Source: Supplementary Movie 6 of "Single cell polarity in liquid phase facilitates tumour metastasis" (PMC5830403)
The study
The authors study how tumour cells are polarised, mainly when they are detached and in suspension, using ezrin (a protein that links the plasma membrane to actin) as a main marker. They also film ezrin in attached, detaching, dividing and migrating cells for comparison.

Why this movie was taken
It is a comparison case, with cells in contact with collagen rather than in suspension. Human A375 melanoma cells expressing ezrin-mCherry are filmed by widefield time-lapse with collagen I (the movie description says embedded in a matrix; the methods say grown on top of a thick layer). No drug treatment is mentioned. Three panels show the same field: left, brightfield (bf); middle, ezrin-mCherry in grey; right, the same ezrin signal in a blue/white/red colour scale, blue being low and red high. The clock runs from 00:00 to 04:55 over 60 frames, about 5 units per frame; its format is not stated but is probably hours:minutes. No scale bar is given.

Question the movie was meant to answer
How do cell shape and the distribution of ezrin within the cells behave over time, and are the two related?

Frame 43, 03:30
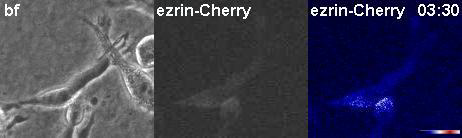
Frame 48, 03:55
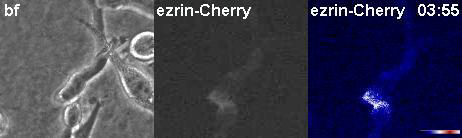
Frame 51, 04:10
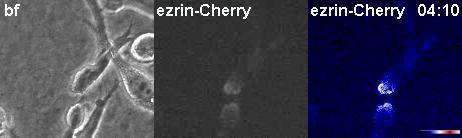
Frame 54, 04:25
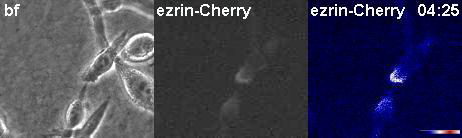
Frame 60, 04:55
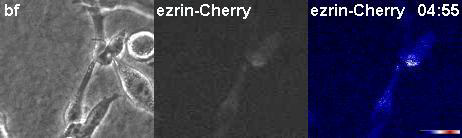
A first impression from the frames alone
The ezrin-rich pole of the compact cell becomes the site of a new process as the cap disperses. Seen: at 04:10 the compact cell has a cap facing the spindle. At 04:20 a thin strand leaves that same edge, the cap weakens, and the strand lengthens and thickens to 04:55 while ezrin spreads along it. Known: strong ezrin-mediated membrane-cortex attachment is generally thought to oppose protrusion, so protrusion would be expected away from a cap. Inference: loss of ezrin may free the membrane and convert a rear-like pole into a front, a polarity reversal. The competing reading is a membrane tether pulled out by the departing spindle and later filled with cytoplasm.

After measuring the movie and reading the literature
Strand appears at ezrin cap as cells part
In one pair of touching melanoma cells, a thin strand appears at the ezrin-rich side of the cell left behind as its neighbour departs, before the ezrin clearly falls, so it is more likely a stretched connection than a new front released by ezrin loss.

The decisive tests (cutting the strand, imaging actin and adhesions, sampling faster than five minutes) cannot be run on this movie, and the event is one cell, with 0 of 5 other movies repeating it. The conclusions are therefore narrow.

Two A375 cells expressing ezrin-mCherry lie against each other on collagen. The elongated one retracts its tail and leaves. Both have ezrin on the sides that face each other. The first reader proposed that the compact cell's cap disperses and so frees its membrane to send out a process.

The strand is real and is in both channels. A faint bridge crosses the opening gap at frames 51-52 and spans about 41 px by frame 60. It may thicken: one width measure rises from 2.8 to about 4.5 px, while another stays at 2-3 px.

The cap dims about 40%, and its peak-to-mean ratio falls from 2.66 to 2.02, so there is some flattening. But the upper part of the body keeps 50-61% of the body's ezrin without trend. The field loses only about 9% and the neighbour's cap 16%, so bleaching alone is unlikely; focus change and flattening remain possible.

Order speaks against ezrin loss as the trigger. The strand is visible while the cap is at or within about 6% of its maximum, which meets the first reader's own refuting condition, within the limits of five-minute sampling.

The neighbour's ezrin-bright edge recedes from 8.9 to 41.6 px as the strand lengthens, as a bridge drawn from a contact predicts. Strand ends after frame 53 were placed at the spindle, so this agreement is partly built in. Against a purely passive tether are the possible thickening and the absence of recoil when the neighbour rounds up. I favour a bridge pulled out first, perhaps then filled or actively extended. Active following of the neighbour is the main rival: one other cell extends a process towards the same spot.

In Movie 8, threads between separating cells stay thin; one cell's cap persists and the other's spot fades. That settles neither reading, and all five comparison movies use another cell line without collagen.

The paper cites this movie only for ezrin accumulation in the amoeboid switch; Fig. 10f proposes the pole as the rear in migration. Bridges between parting cells are known. What is left is one bridge arising at an ezrin cap: a small lead, not evidence for polarity reversal.

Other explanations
1. Active protrusion following the neighbour or a matrix track, about 28%. FOR: apparent thickening, no recoil; 1 other cell (lower right, ezrin-dark) extends a process towards the same junction at f55-59. AGAINST: appears in the contact gap as it opens; by eye the tip does not lead the departing spindle before f57. Not separable from the bridge without actin or cutting. 
2. Ezrin loss frees the membrane and reverses polarity (first reader), about 6%. FOR: peak falls 40% and peak/mean 24% as the strand grows; no sampling below 5 minutes. AGAINST: strand visible before a clear fall; pole share without trend; ezrin is present in the strand. 
3. Strand is the spindle's trailing tail, or shared, about 6%. FOR: the spindle retracts a long tail at f46-48. AGAINST: strand widens into the compact body. 
4. Artefact: strand no, it is in both channels; part of the dimming, possibly.

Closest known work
Nearest, PMC9030013 (opened, passages): nanotubes form by contact, docking and stretching as cells move apart. Same: strand between separating cells, lengthening with separation. Differs: theirs thin and break; here no thinning is seen and the base is an ezrin pole. Left as new: only the coincidence of such a bridge with an ezrin cap, in one cell. 
PMC7226329 (opened, passages): review of outgrowth versus dislodging, the two readings here. 
PMC11378911 (opened, opening passages): Rho activates ERMs in retractions and is absent from protrusions; background for the reader's expectation. 
PMC2994655 (opened, passages): ERM deficiency lowers tether force and increases blebs; no local cap-to-process switch in passages read. 
PMC6167055 (not opened, abstract only): ezrin on curved membranes. 
PMC5830403 (source, opened).

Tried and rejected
Cap/lower-body ratio: no usable trend, lower body only 4-10 grey levels. Automatic dark-line trace: worked at f51-53, lost the visible strand from f54, so later zeros are failures of the method. Section-averaged width: flat 2-3 px; per-section FWHM rises; the disagreement is kept as a caution. Cap values at f48-49 discarded because the spindle's cap enters the window. Pre-existing process at this edge: a dark process and ezrin spot lie up-right of the cell at f1-3, ownership unresolved. Bleaching as sole cause of dimming: unlikely.

